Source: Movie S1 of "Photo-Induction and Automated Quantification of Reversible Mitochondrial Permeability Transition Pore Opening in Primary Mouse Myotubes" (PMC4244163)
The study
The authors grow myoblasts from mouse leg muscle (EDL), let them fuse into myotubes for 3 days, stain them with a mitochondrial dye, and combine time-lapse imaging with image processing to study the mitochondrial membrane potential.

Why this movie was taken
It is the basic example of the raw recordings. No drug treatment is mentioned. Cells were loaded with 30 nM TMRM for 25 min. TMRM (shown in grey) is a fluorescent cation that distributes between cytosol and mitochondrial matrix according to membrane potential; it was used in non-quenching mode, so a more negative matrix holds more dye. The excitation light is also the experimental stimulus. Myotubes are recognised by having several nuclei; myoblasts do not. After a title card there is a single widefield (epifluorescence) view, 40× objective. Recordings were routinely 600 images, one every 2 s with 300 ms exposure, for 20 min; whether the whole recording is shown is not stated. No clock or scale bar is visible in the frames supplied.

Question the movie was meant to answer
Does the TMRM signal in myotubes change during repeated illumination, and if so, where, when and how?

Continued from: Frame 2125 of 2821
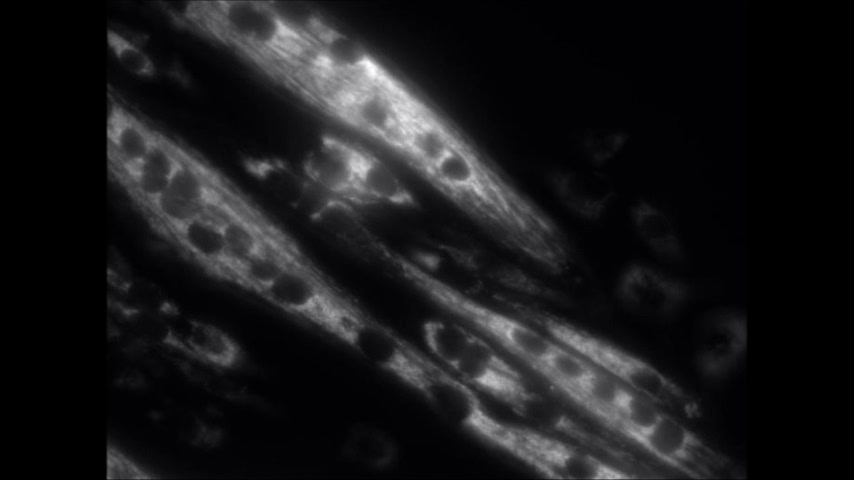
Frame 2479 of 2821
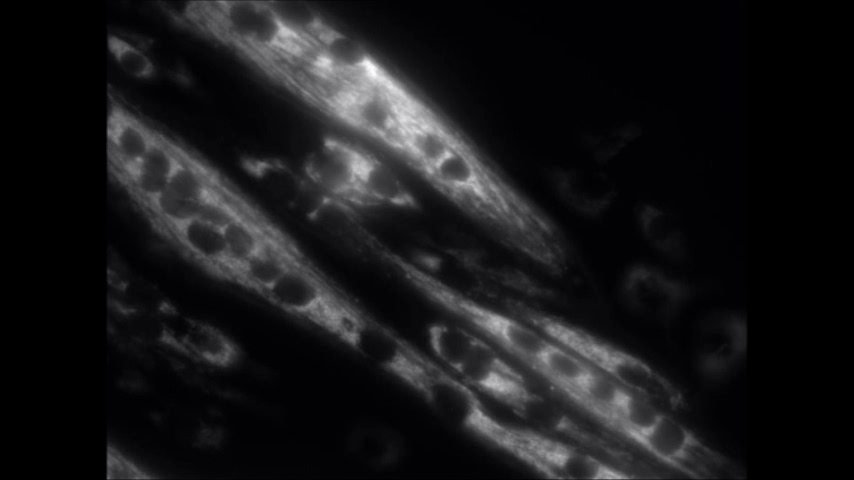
Reversible depolarisation of small mitochondrial groups is at its most frequent here, while the myotube bodies stay polarised. Beside a nucleus at the lower edge of the long myotube, a patch loses about a third of its TMRM near frame 2231 and refills by about 2340. Further along that edge another falls by a third near 2301 and returns by about 2420; between the two large nuclei, one falls by a third near 2371 and is back by about 2450. Each stays low for tens of frames while nearby strands keep their dye. That is the pattern of a leak that opens and closes in a limited set of organelles, as reversible pore opening would produce, though another channel could do the same.

The narrow myotube's tapered end stays dim without clearly losing more.

The slender cell keeps withdrawing its far tip, and its nucleus follows by about a third of its diameter, probably by cortical contraction with release of adhesions. The nuclei nearest the narrow myotube's dim end again shift toward it, and the farthest barely moves, so the row keeps stretching. The binucleate cell edges the other way.

The small round gap in the long myotube is sharper, with a bright speck inside, which fits a vacuole. The compact cell below that myotube and some faint rounded cells dim further.

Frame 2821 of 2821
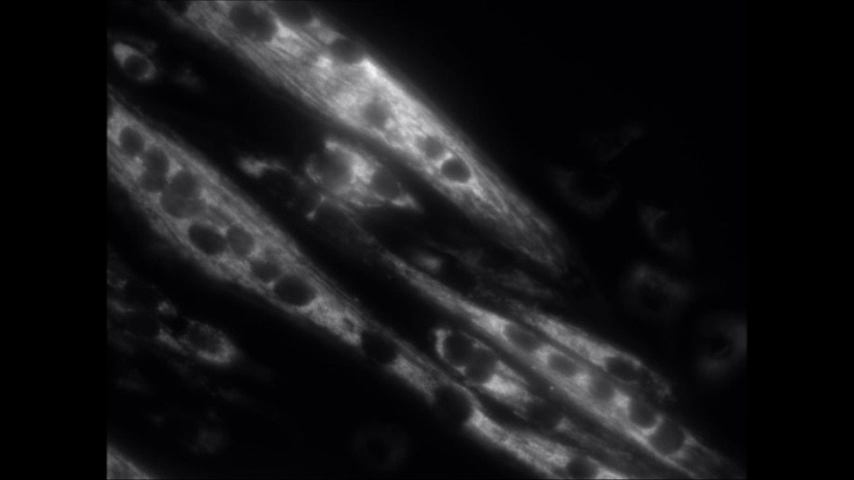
Mitochondria go on discharging and recharging in small groups to the end, while the myotube bodies remain polarised. Between the two large nuclei of the long myotube, a patch loses about a quarter of its TMRM near frame 2531 and refills; a neighbouring one loses 40% near 2591, and refills by about 2690. Just beyond the second large nucleus another falls by a quarter near 2676 and is largely back by about 2780. Different groups in the same stretch take turns, so these organelles survive the leak and respiration can restore their voltage. The narrow myotube's tapered end regains no more than a little dye along its border.

The slender cell draws its far tip and nucleus further back, and the binucleate cell edges the opposite way. The small cell near the upper end of the long myotube also shifts, and the narrow myotube's nuclei barely move now. The round gap in the long myotube narrows, perhaps as a vacuole shrinks or focus changes.

Overall, I see many brief, local, reversible depolarisations, one lasting regional loss and a slow dimming of every cell. The reversible part of the authors' interpretation is visible; that the permeability transition pore causes it needs evidence TMRM cannot give.

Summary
Respiration keeps the mitochondrial matrix negative, so TMRM accumulates there while nuclei, which lack mitochondria, stay dark. No clock is shown, so I give movie frames; if some 600 images at 2 s fill 211–2821, one movie frame is about half a second. Myotubes hold polarised mitochondria in lengthwise strands and around nuclear rows throughout. Within them, small groups of mitochondria, each smaller than a nucleus, repeatedly lose TMRM within an image or two, stay low for tens of frames, then refill in place. The narrow myotube's tapered end, dim from the start, loses a further quarter to a third along its border, mostly by 685, and does not recover clearly.

Meanwhile, cells rearrange with their mitochondria loaded. The binucleate cell creeps lengthwise from 331 onward; the slender cell withdraws its far tip from before 1039, faster after 1753; nuclei in the narrow myotube separate gradually. Below the long myotube, a stretched cell rounds up between 1153 and 1453, then dims. The focus is adjusted repeatedly, for example near 1153 and 1456, so field-wide sharpening is not dye release.

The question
Yes. Where: in small patches, most often in the long myotube, also in the brightest and narrow ones and the slender cell. When: from the first images (211–216) to the end, most often between about 1771 and 2479. How: abrupt losses, commonly of a sixth to a third, up to nearly half; most refill, typically after 50–130 frames, roughly 25–60 s. Examples are 516, 1271, 1421, 2231 and 2591. Neighbouring strands are spared, so focus and bleaching do not explain them. In TMRM-loaded heart cells, photon stress gives similar transient losses that cyclosporin A and an antioxidant reduce (PMC9146742). Here no inhibitor or unilluminated control is shown, so the pore is plausible but not identified. Superimposed is a slow loss of about a quarter from the myotube bodies between 331 and 2821, from bleaching, dye loss or mild depolarisation.

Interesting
1. Patches in the long myotube discharge again and again near its two large nuclei (1421, 1976, 2371, 2591). A shared calcium or ROS source, or coupled mitochondria, may make this stretch prone; the repetition is clear, its cause a guess. Map matrix calcium and ROS with TMRM, with and without cyclosporin A.

2. The nearest nucleus in the narrow myotube moves toward its dim end by over half its diameter while the farthest hardly moves, so the row stretches (331 versus 2821). This could be motor-driven spacing or cortical pull. Track nuclei with a DNA label while perturbing kinesin-1, dynein or actomyosin.

3. Some small and rounded cells lose nearly half their signal, against about a quarter in myotube bodies (331 versus 2821). They may buffer light stress less well, but rounding, movement and focus make this low-confidence. Compare confocal TMRM, normalised to a voltage-independent mitochondrial marker, with and without antioxidants.

